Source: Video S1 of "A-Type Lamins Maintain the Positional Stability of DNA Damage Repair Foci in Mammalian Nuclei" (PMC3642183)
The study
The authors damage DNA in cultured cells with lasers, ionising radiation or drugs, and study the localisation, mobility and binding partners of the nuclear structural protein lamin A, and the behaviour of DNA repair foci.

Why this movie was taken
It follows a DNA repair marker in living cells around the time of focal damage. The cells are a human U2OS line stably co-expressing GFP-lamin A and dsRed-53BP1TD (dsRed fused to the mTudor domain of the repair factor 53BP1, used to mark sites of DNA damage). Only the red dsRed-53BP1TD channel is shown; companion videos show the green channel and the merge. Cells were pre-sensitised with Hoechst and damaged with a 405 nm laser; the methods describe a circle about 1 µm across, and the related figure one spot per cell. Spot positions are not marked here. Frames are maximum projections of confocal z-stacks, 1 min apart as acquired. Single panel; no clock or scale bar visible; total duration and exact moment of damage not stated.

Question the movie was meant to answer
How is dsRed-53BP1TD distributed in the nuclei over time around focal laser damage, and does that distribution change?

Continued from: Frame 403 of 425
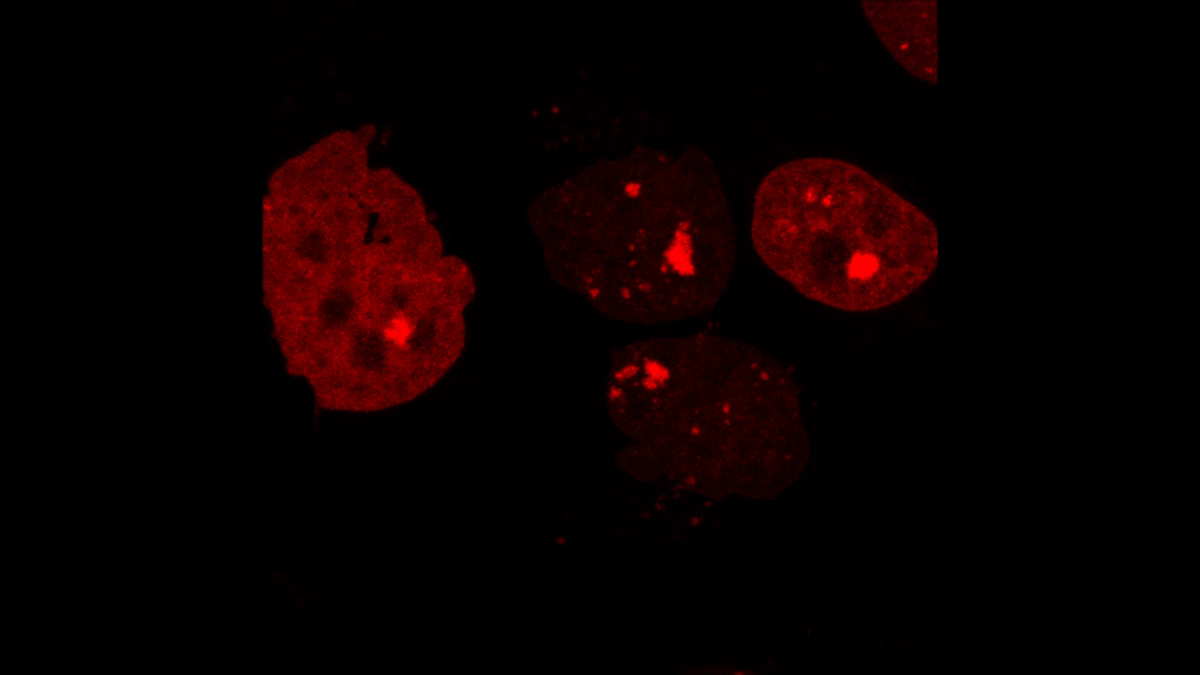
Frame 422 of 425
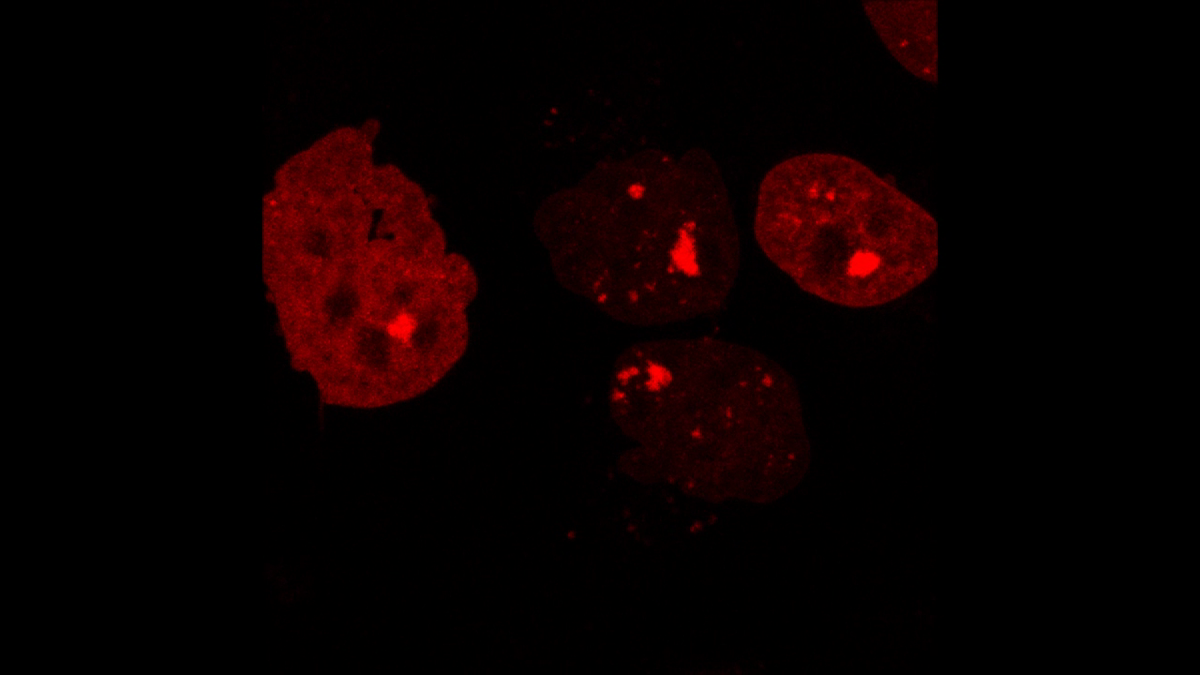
The lower dim nucleus keeps reassigning dsRed-53BP1TD among its minor sites, now over only about five minutes. The older central focus that had recently brightened loses about a third of its signal, so that gain was brief, while the newly formed interior punctum beside it holds its brightness. The focus near the far margin brightens and broadens, fainter satellites appear beside it, and another punctum sharpens along the same side. Opposite changes within one nucleus argue against bleaching as the only cause and suggest local gain and loss of binding sites, although small movements in depth could contribute.

The main domains persist in all four nuclei, with only modest reshaping: the upper dim nucleus's site lengthens a little more at its beaded tip, the oval nucleus's flattens slightly, reversing its recent rounding, and the lobed nucleus's remains beside its nucleolus. The marker is therefore still retained at the presumed laser damage about 98 minutes after the first image, whereas many minor foci have come and gone. This probably reflects dense or hard-to-repair lesions, or long-lived histone marks; the marker alone cannot show whether the DNA breaks remain open.

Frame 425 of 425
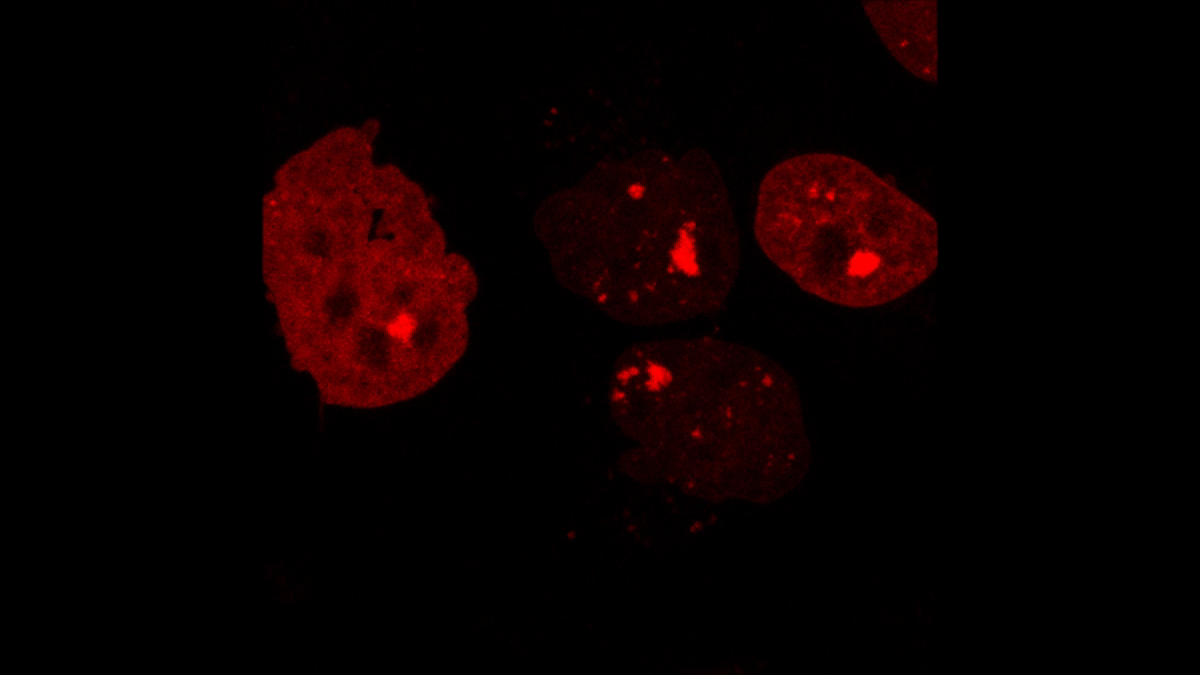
The nuclei show no change in dsRed-53BP1TD here because these last frames hold one acquired image. Even the extranuclear puncta, which moved freely earlier, stay in place, so the stillness says nothing about whether binding has stabilised.

The movie therefore ends, about 98 minutes after its first image, with the marker still concentrated at one main domain in each of the four fully visible nuclei. Over the whole record, these domains built up mostly in the first ten minutes, grew slowly for some time afterwards, longest in the two dim nuclei, and then persisted with modest reshaping, while many smaller foci appeared, faded or rearranged. Retention over this time probably means that 53BP1-binding chromatin marks outlast the initial injury, with or without unrepaired breaks. Because the laser targets are unmarked, assigning these domains to laser damage remains an inference from their nearly simultaneous onset and their number per nucleus.

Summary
The dsRed-53BP1TD reporter moves between a mobile nucleoplasmic pool and damaged chromatin carrying histone marks that, in other work, bind 53BP1's Tudor domain. The 425 video frames hold only 99 distinct images, so at one image per minute the record lasts about 98 minutes. At frame 1 the nuclei differ: two hold abundant diffuse reporter, while others show endogenous-looking foci over a weak pool. Accumulation starts within the first images, and by frame 53 (about 12 min) each of the four fully visible nuclei concentrates reporter at one dominant site. The lobed and oval nuclei's sites nearly stop enlarging by about 20–25 min, whereas those of the two dim nuclei expand slowly for roughly an hour or more. All persist to the end, moving with their nuclei while changing shape. Smaller foci appear, split and fade around them over minutes to tens of minutes. The nucleoplasm loses about 42–47% of its signal; GFP-lamin A in the companion video fades by about 35–40% in the same nuclei, so most dimming is probably bleaching. Opposite changes among foci in one nucleus still suggest local gain and loss of binding sites. Persistent marker does not prove that breaks remain open.

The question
Yes, the distribution changes: dsRed-53BP1TD goes from diffuse signal and scattered foci to one lasting dominant domain in each of the four fully visible nuclei, with changeable minor foci around it. Frames 1 and 53 show the build-up, whose pace fits 53BP1 recruitment elsewhere, a lag of one to two minutes and then accumulation over about five (PMC3408406). Frames 157, 265, 403 and 425 show retention. In U2OS cells elsewhere, foci at clustered alpha-particle damage also kept a fairly constant size over 75 min (PMC5855741). The movie answers the redistribution clearly but its link to the laser only partly, because target, exact timing and a fully visible undamaged control are missing. The nearly simultaneous onset in four nuclei favours the laser. The lobed and upper dim nuclei are the strongest cases, as their domains arise where frame 1 shows no comparable focus. The oval nucleus strengthens an existing patch, and the lower dim nucleus has competing foci, though its main site rises in step with the upper dim nucleus's.

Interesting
1. The lower dim nucleus gains and loss-prone foci behave independently: its edge focus grows until about frame 212 and is almost gone by 403, while far-margin and interior foci build within about seven minutes. This may reflect local repair and new imaging-induced or endogenous damage. Turnover is fairly certain; cause is not. Test with unirradiated, low-light controls, single z-planes and γH2AX staining.

2. Dominant domains form over both strong and weak nucleoplasmic pools, and the upper dim nucleus's becomes at least as large as those of the bright nuclei. Binding sites, rather than reporter supply, may limit their size. This is tentative with four nuclei and with the brightest domains saturated on the display. Test by relating calibrated focus intensity to reporter level at fixed laser dose, with FRAP for exchange.

3. The two dim nuclei seem joined by a thin strand and puncta throughout. The strand dims, but beads on it remain at frame 425, and lamin A in the companion video stays drawn out to a point on the upper nucleus and concentrated opposite it on the lower one. They could be sister nuclei sharing a chromatin bridge or envelope tether that held for the whole record. This is moderate confidence for a tether and low for its nature. Test with DNA and BAF labelling, and lineage tracking from mitosis.

